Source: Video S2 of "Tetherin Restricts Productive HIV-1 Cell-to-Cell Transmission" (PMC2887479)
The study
Tetherin is an interferon-inducible host protein known to retain newly made HIV-1 particles at the surface of infected cells; the viral protein Vpu counteracts it. The authors coculture virus-producing donor cells with uninfected target cells and ask whether tetherin affects direct cell-to-cell transmission.

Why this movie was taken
It is the Vpu-deleted (ΔVpu) condition of a live-imaging pair; Video S1 is the wild-type virus. Donors are human Jurkat T cells electroporated 18-24 h earlier with ΔVpu proviruses, with and without a Gag-GFP tag (green, viral Gag protein), and centrin-RFP (red, marks the donor centrosome). Targets are Jurkat cells stably expressing actin-RFP (red). Single panel, spinning-disk confocal, 37°C; a 3D stack every 20 s for 2 h, probably shown as a 2D maximum projection, as in the related figure. The printed clock is given as time after mixing and runs from 40 to 158 min, although the caption says imaging began immediately. No scale is given.

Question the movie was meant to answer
How is Gag distributed in donor cells lacking Vpu, and how does it behave over time when they touch target cells?

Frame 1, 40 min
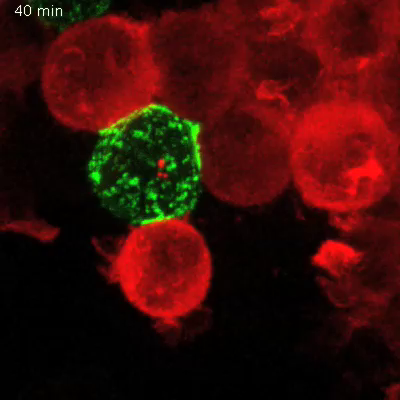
The central donor T cell is making HIV-1, and Gag-GFP reports where the viral structural protein collects. Gag normally assembles at the inner face of the plasma membrane and buds off as particles. Tetherin holds finished particles on the cell surface, and Vpu removes that restraint. With Vpu deleted, any tetherin the Jurkat donor makes should act unopposed. In other work, Env on donors binds CD4 on targets, and Gag, Env and receptors gather at the contact, a virological synapse through which virus passes directly. The experiment asks whether retained virus can still be concentrated there and transferred.

At 40 min the donor already touches at least three actin-RFP targets, and Gag forms nearly continuous bands along those flattened interfaces. Its free edge carries separate patches instead, so the bands are unlikely to be just membrane seen edge-on. Many more Gag clusters cover the rest of the cell, as expected for tethered particles, although a projection cannot separate surface clusters from assembly sites or internalised virus. The centrin-RFP spots lie near the middle of the donor, showing no clear orientation toward one contact, though their depth is unknown. No distinct Gag is evident inside the adjoining targets, so transfer is not yet visible.

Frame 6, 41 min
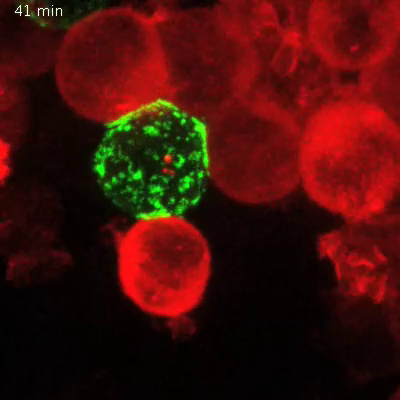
The donor holds its Gag in place while its targets remodel their actin quickly. Over about 100 seconds, the three Gag bands stay on the same interfaces, and the larger patches elsewhere, including the one on the free edge, keep their positions relative to the cell. Only small clusters shift, with no directed flow toward a contact. Slow-moving patches fit assembled Gag lattices or tethered virions, but stability alone cannot show that tetherin holds them.

The target below the donor repeatedly reshapes thin actin ruffles beside the contact and at its far pole, yet the interface itself holds. Ruffling like this is probably Rac-driven Arp2/3 assembly, which Jurkat cells favour because they lack PTEN and so have high PI3K signalling. The cluster drifts slightly as a unit, suggesting adhesion strong enough to withstand this movement. The donor centrosome stays central, and no Gag has clearly entered a target.

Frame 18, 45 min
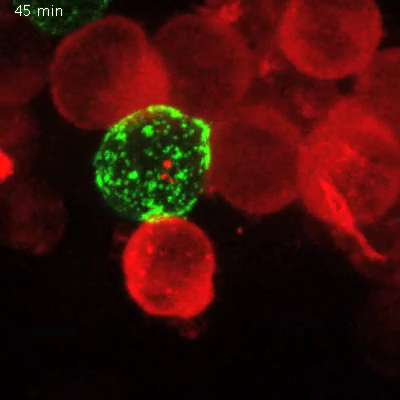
The donor keeps all three contacts, but Gag within them is rearranging. The interface with the upper-left target bows outward as the two cells shift, and its straight Gag band becomes a curved, more broken row, strongest near the donor's top. The band facing the right-hand target also becomes more beaded, while Gag at the lower contact thickens into a compact patch. This change is gradual, so Gag is less fixed than the first 100 seconds suggested. Clusters may be sliding with the membrane, but a small rotation of the donor or a tilted interface could look similar in projection. No steady stream of Gag toward any contact is visible.

Away from the donor, a neighbouring target throws up an actin-rich fold that lengthens into a long ridge within about two minutes, probably a ruffle built by branched actin assembly. Such activity therefore does not require donor contact. The donor's centrosome remains central, and no Gag is clearly inside a target.

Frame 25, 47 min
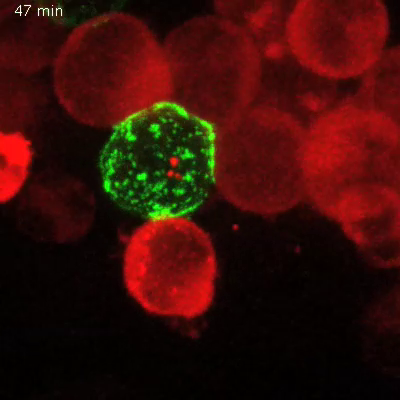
The donor keeps a largely fixed pattern of Gag while its contact with the right-hand target flattens. The beaded, bulging band there gradually becomes a straighter, more continuous line that reaches further along the interface. This could reflect spreading adhesion bringing Gag already at the membrane into the contact, although a small tilt of the cells would also straighten it. The large patches elsewhere and the centrin spots move almost together with the donor, so there is still no sign of Gag streaming toward a contact or of the centrosome polarising. Gag remains compact at the lower contact, with none clearly inside a target.

Targets outside the cluster move much more. The neighbour's actin ridge folds down within about 20 seconds, as expected of a short-lived ruffle rather than a stable bridge. To the donor's left, a strongly actin-labelled target advances into view and a dim one also shifts closer, though neither touches the donor's free edge. Their approach could be migration or drift.

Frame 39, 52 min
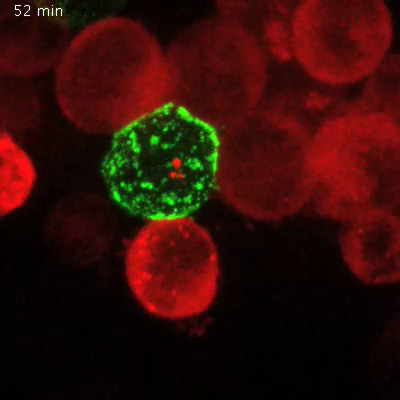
The donor is fitting itself more closely against its neighbours, and Gag follows the changing interfaces. Its rounded top draws into a blunt peak between the two upper targets. The bowed upper-left contact straightens, leaving a thin, nearly continuous Gag line along it. At the lower contact, the compact patch spreads into a flatter, wider band. Adhesion widening the contacts, with Gag carried along in the membrane, would explain this, but so would changing tilt, so new recruitment is not shown.

Several large Gag clusters, including the left-edge patch, also shift slightly toward the lower target while the centrin spots barely move. A slight roll of the donor or cortical flow is more likely than selective delivery to one synapse, and the centrosome remains unpolarised.

A few faint Gag specks lie just beyond the right-hand interface. They could be virus or membrane protrusions, and do not establish uptake. The two targets to the left still do not touch the donor.

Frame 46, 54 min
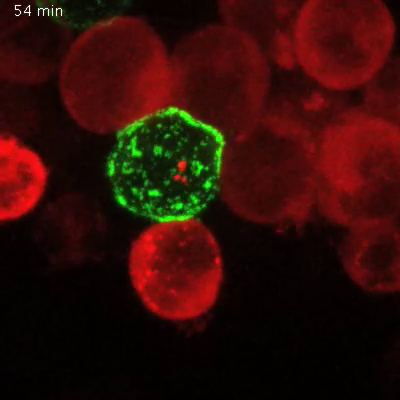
The donor keeps its synapse-like contacts, and Gag along its upper-right face closes into a more continuous band. The gap near the donor's peak fills and the band bends slightly inward under the target above, ending in a bright corner where that target meets the right-hand one. Gag clusters probably slide together as the membranes conform, although a small tilt could also merge them in projection. On the contact-free left edge, scattered puncta also gather into a brighter patch, so clustering does not strictly require a target. The lower band holds, and the centrin spots only shift with the cell, so the centrosome still shows no polarisation.

The faint specks beyond the right-hand interface are no longer evident, which gives no support for uptake. That target grows small actin projections on its lower side, away from the donor. The strongly labelled left target moves nearer, while the dim one recedes. A second Gag-positive cell comes further into view against the upper-left target, which may therefore be contacting two donors.

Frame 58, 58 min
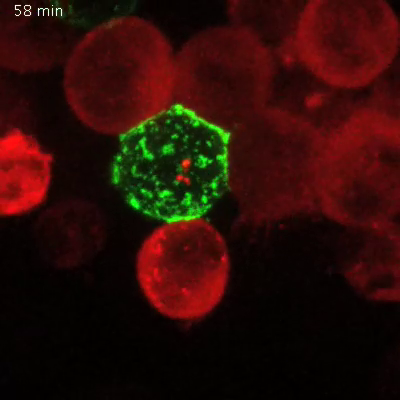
The donor is now packed into a faceted shape, its upper membrane straightened between sharp corners as it conforms to three targets. Gag thins into taut lines along the two upper faces and stays concentrated in knots at the peak and upper-right corner, while the right-hand band becomes fainter and more broken. Gag may be sliding toward contact edges, but tightly bent membrane at a corner would also look brighter in projection. The clusters elsewhere and the centrin spots largely keep their arrangement, so directed delivery and polarisation remain unsupported, and no target clearly contains Gag.

The right-hand target spreads, losing its round outline. A rounded, actin-edged protrusion appears briefly at its lower side near the donor, leaving a fringe of fine projections, probably ruffling or a bleb. The strongly labelled left target suddenly ruffles within the last minute without touching the donor. Its gap to the donor barely changes, because the field drifts together, so it is no longer approaching.

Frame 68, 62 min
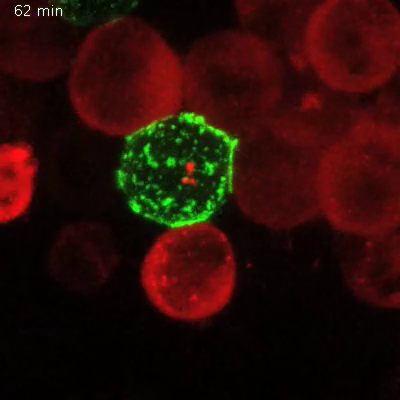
The donor re-forms the Gag line on its right-hand contact, so the thinning seen at 58 min was not a lasting loss of Gag there. Over about three minutes the broken band becomes a thin, continuous line running down from the upper-right corner, which is drawn into a small point between two targets. Meanwhile, the right-hand target rounds up and loses its fringe of projections. Its retraction probably pulls the adherent donor membrane taut, bringing Gag already present into one edge-on sheet, although local recruitment or tilt could also contribute. The donor's peak relaxes into a blunt, beaded cap, suggesting that corner enrichment depends partly on cell shape.

Elsewhere the large Gag clusters keep their arrangement, including those on the free edge, and the centrin spots remain central. Contact remodelling therefore still occurs without visible centrosome polarisation or Gag uptake. The ruffling left target now moves away from the donor without having touched it, its ruffles persisting mainly at the upper end.

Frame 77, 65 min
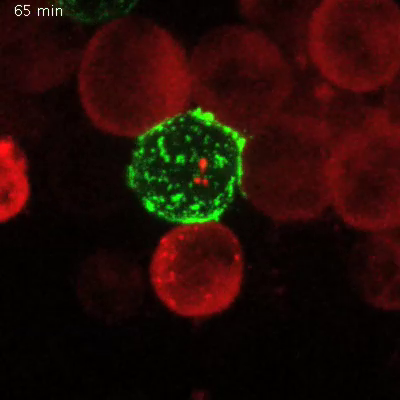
The donor holds all its contacts while Gag along them is redistributed again. On the right-hand contact, the thin line thickens and becomes beaded, its upper-corner point fills into a compact knot, and its lower end now curves outward as a fine tail along the target's rounded side. Adherent donor membrane drawn out as the cells shift would explain the tail; virus on the target surface is another possibility. A few faint specks beyond the upper corner are equally ambiguous and do not show uptake. At the lower contact, Gag now reaches a distinct corner on the right, perhaps because the donor membrane is sliding along this target.

The other large clusters and centrin spots move with the donor, so reshaping at the edges still explains more than directed delivery. The lower target stays round and smooth, with actin puncta but no clear actin build-up at the interface. The ruffling left target moves further away, while the dim cell approaches the lower target rather than the donor.

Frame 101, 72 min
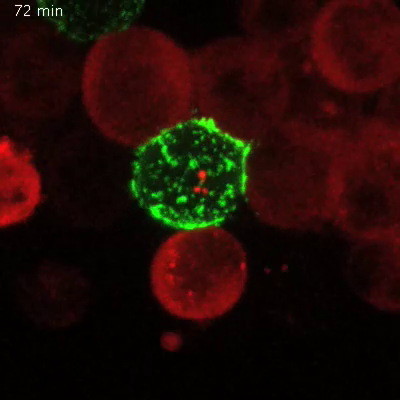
The donor keeps its three contacts, and one of its large Gag patches slides along the membrane toward the lower target. The lower-left patch, which sat on the free edge, moves and spreads along the rim until it nearly joins the lower band, while that band's right corner smooths out. The left-edge patch and the clusters over the middle of the cell largely keep their places relative to the donor's outline, so this looks more like local sliding of membrane-bound Gag than a roll of the whole cell. Sliding of this kind could bring Gag to a contact without targeted delivery; the centrin spots stay central.

At the right-hand interface the fine tail disappears, fitting a transient membrane extension better than stably deposited virus. The corner above it lengthens into a sharp tip, probably donor membrane pulled between two targets. Specks near the tip and peak remain ambiguous, and no target clearly contains Gag.

The left target swings back somewhat, sprouts spiky actin projections around 70-71 min, then partly retracts them, still without contact. The dim cell drifts away from the lower target. The second Gag-positive cell presses further against the upper-left target, but shows no bright Gag band there.

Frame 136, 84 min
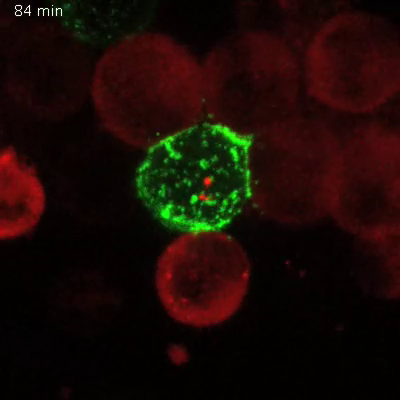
The donor keeps its three contacts, but small Gag puncta now collect outside them, the strongest hint so far of material leaving its surface. They gather from about 74 min and recur through 84 min along the lower-left rim of the right-hand target, in the cleft above the donor's peak, on the upper-left target's lower flank from about 78 min, and later on the lower target's shoulder. Recurrence at several target borders makes debris less likely. Virions deposited on targets or Gag-bearing donor protrusions would both fit, and neither shows uptake into a target.

Within the donor, Gag shifts from the peak into a thicker band ending at the upper-right corner, while the right-hand line thins and beads again. The lower-left patch moves inward and Gag crowds above the lower contact as a broad zone, suggesting that the donor is tilting or its cortex is sliding. The centrin spots stay central, and the lower target shows no actin build-up at its contact.

The second Gag-positive cell shows a thin Gag line against the upper-left target around 75-82 min, which then fades, so stable recruitment there is not established.

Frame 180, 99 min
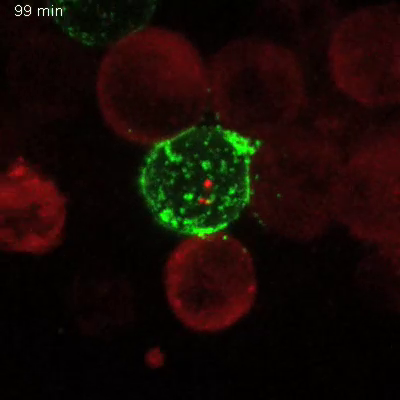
The donor now appears to be leaving small amounts of Gag on its targets, while most of it stays on the donor. A punctum on the lower target's shoulder moves away from the contact along that target's edge, and a second appears beside the interface from about 96 min. Another travels along the upper-left target's edge, ending roughly a third of a donor diameter further from its contact. Others spread along the right-hand target's lower-left rim, and at least one lies over its body, clear of the donor. This favours virions or torn membrane fragments riding on target surfaces, although thin donor tethers could carry some. The projection cannot show uptake.

Meanwhile, the upper-right band gathers into a broad, dense plaque with a protruding tip, and the diffuse zone above the lower contact condenses into a compact patch by about 91-96 min, then starts to break up. Gag clusters probably coalesce within adherent membrane, helped by tilting. Tetherin could retain virus in such plaques, but this movie alone cannot show that. The centrin spots remain central, so visible centrosome polarisation does not accompany the plaques. The left target re-ruffles without touching the donor.

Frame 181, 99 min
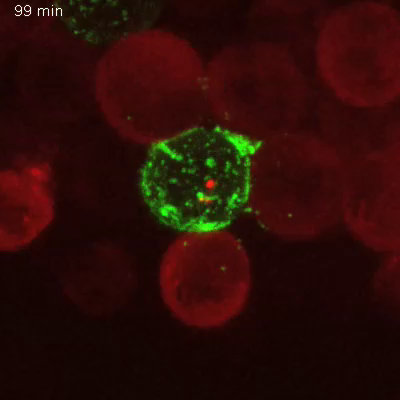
The donor keeps its contacts and most of its Gag, while the targets carry more visible Gag puncta. The clock runs on at its usual three frames per minute, so it treats this as an ordinary 20-second step, yet several cells jump, the donor's Gag rearranges as much as it usually does in roughly 4-8 min, and the background brightens. Recording was probably interrupted and its settings changed, although the new display may exaggerate the apparent gap. I would not read speed, higher actin or sudden transfer from this step, and later clock times may lag behind the true time after mixing.

The puncta's positions do add something. The lower target now has one on its left shoulder, another over its body and some at its right rim; others lie over the right-hand target and along the cleft between the two upper targets. Some sit well clear of the donor, supporting virions or membrane fragments carried on targets, though surface and internalised Gag still cannot be separated.

The upper-right plaque and its drawn-out tip persist, as does the dense lower band, so these accumulations outlast the break. The lower-left patch opens into a looser loop, probably clusters rearranging or viewed differently. The centrin spots remain central.

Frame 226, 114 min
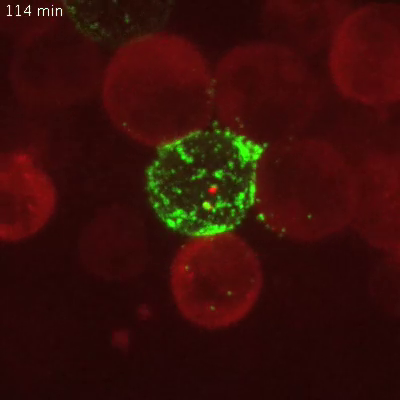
The lower target is carrying Gag puncta away from the donor, the clearest sign so far that this material belongs to the target. Over 15 minutes the punctum on its left shoulder moves down its side. The one over its body and the one that began at its right rim travel roughly half a cell diameter toward the far pole. They move gradually and in the same direction, so the target is probably rolling or sweeping surface virus rearward by cortical flow. Endosomes carried by a turning cell would look similar, so uptake remains unproven, but thin donor tethers are now less likely for these puncta.

Puncta on the right-hand target, in the upper cleft and on the upper-left target's edge mostly keep their places, so transport in this interval is largely confined to the lower target. The donor retains most of its Gag: the upper-right plaque and the lower band persist, while the lower-left loop breaks into clusters. A Gag cluster overlaps the lower centrin spot, perhaps only in projection, and the centrosome stays central.

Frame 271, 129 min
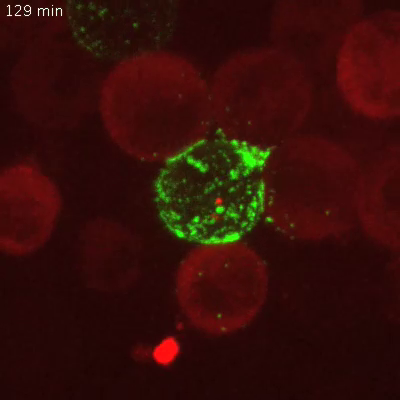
The lower target keeps moving Gag puncta away from the donor, and a new one joins them. From about 116 min a punctum near the contact's right side travels down over the target's body, while two older ones continue toward the far pole, where one reaches the edge. The left punctum instead drifts inward, which fits a rolling cell or converging cortical flow. The new punctum suggests that transfer is continuing, although rotation could have revealed older virus, and uptake remains unproven.

Puncta also move outward over the right-hand target, and those in the upper cleft spread onto both upper targets, so transport is no longer specific to the lower target.

The donor still retains most of its Gag in the upper-right plaque, the lower band and a now thin, continuous upper-left line. The Gag cluster separates from the lower centrin spot by about 124 min, so their overlap was probably a projection effect. The centrosome remains unpolarised.

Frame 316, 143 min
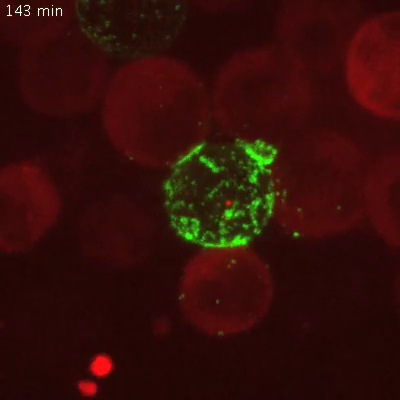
The lower target no longer carries all its Gag away from the contact, so a steady rearward sweep does not describe this interval. One older punctum moves from near the far pole back toward the cell's middle, while the left one reverses and reaches the side edge. From about 138 min a new punctum emerges just below the contact, and the one that arrived at about 116 min slides back beside it, so the two end as a close pair. Rolling could move puncta on opposite faces in opposite directions, but independent surface or endosomal movement also fits. The new punctum may be fresh transfer or older virus turned into view; uptake remains unresolved.

On the right-hand target, a bright punctum travels along the lower rim and clear of the donor, strengthening the case for target-associated virus or membrane.

The donor's upper-right plaque loses its tip and opens into a rounded loop, and the lower-left loop re-forms. Gag probably lines folded membrane or rearranges within retained patches. The upper-left and lower bands persist. A Gag cluster enlarges beside the upper centrin spot while the lower spot becomes hard to see, but the centrosome still shows no polarisation.

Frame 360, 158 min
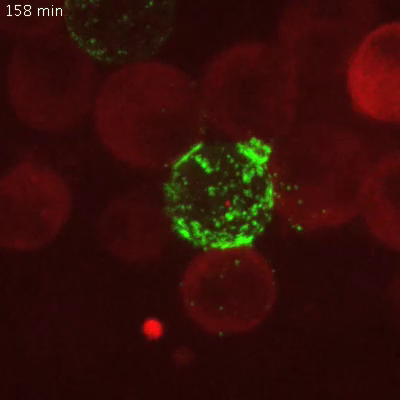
The donor ends the movie still holding all three contacts and most of its Gag, while its targets carry only scattered puncta. The upper-left line and the rounded upper-right plaque persist. The lower-left loop collapses into elongated clusters that crowd toward the lower contact, where the band becomes thicker and more layered. Sliding patches or a slight tilt would explain this without directed delivery. The centrosome stays central.

On the lower target, the paired puncta below the contact separate: one stays near the interface while its fainter partner moves toward the cell's middle. The left-edge group also splits, one member moving inward, yet the puncta over the body and at the far pole barely move. Rigid rolling cannot explain this, so independent surface or endosomal movement is now more likely. Puncta spread further beyond the right-hand interface, but the number clearly outside the donor stays near eight or nine through this interval, so they are redistributing more than accumulating; some new transfer could still be offset by fading or loss from view.

Lasting plaques fit tetherin-retained virus that still permits some transfer. Whether tetherin helps or hinders it requires comparison with wild-type virus, tetherin depletion and transfer counts.

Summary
The donor T cell makes Gag, which assembles at its plasma membrane and normally buds off as virus. Tetherin can hold finished particles on the cell surface, and without Vpu it should act unopposed. From 40 to 158 min the donor keeps at least three target contacts, with Gag bands along them and many clusters elsewhere. Until about 72 min, Gag mainly follows the changing shape of these contacts (52, 65 min), probably by sliding with adherent membrane, although tilt contributes. By 99 min, Gag has gathered into a dense plaque where the donor meets two targets, and a compact band covers the lower contact. Both accumulations persist, rearranged, to 158 min.

Puncta collect outside the donor from about 69-74 min, and by 99 min some lie over targets well clear of it. They then move with or across the targets, consistent with transferred virus or membrane. Their number levels off at roughly 7-13 after 99 min, about 1-2% of the displayed Gag signal, so most Gag stays on the donor. At 99 min the clock runs on normally, but cells jump and imaging changes, so several minutes may be missing; I compare no brightness or speed across that step.

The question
The movie answers it partly. In this Vpu-deleted donor, Gag is clustered over the whole cell and enriched as bands and plaques at contacts (40, 65, 99, 158 min). Over time these regions persist but reshape, and some coalesce into larger plaques. Small puncta reach targets (99, 158 min), so retained Gag does not rule out apparent transfer.

The wild-type donor in Video S1 also forms contact bands, so Vpu loss is not needed for them. Its Gag texture is finer late in the movie, where this donor's patches are about 1.7 times broader, and it ends with about 48 puncta outside it, against nine here. That fits retention without Vpu, but it is one cell each, with different expression and display.

The contacts existed at 40 min, so their formation and the first Gag recruitment are missed. A projection cannot separate tethered virions from assembling or internalised Gag, nor surface virus from uptake. Without tetherin depletion or infection counts, the pair cannot show whether tetherin helps or hinders transmission. In macrophage-to-T-cell cultures, tetherin promotes transfer of virus clusters yet restricts spread (PMC4081785).

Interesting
1. The donor serves several contacts at once while its centrin spots stay central; the wild-type donor's centrin lies close to one contact. Other work links virological synapses to organelle polarisation (PMC3848349), but Gag accumulation here may not need it. I am moderately confident, since depth is unknown and the extra spots may be centrin aggregates. Three-dimensional tracking with pericentrin staining, and microtubule disruption, would test this.

2. Gag builds its largest plaque at a corner between two targets, then opens into a loop by 143 min. Tetherin-linked virions may pile up in folded membrane where adhesions meet. The coarsening is clear, but the cause is a guess. Correlative electron microscopy and tetherin knockdown could distinguish virions from assembling lattices.

3. Puncta on the lower target move in different directions after 129 min: one returns toward the contact it probably came from, another heads back from the far pole, and some stay still while others move (158 min). This suggests independent surface or endosomal transport rather than simple rolling. I am moderately confident about the movement, less about its route. Protease protection, a pH-sensitive Gag tag, CD4 blockade and actin or dynamin inhibition would separate these.

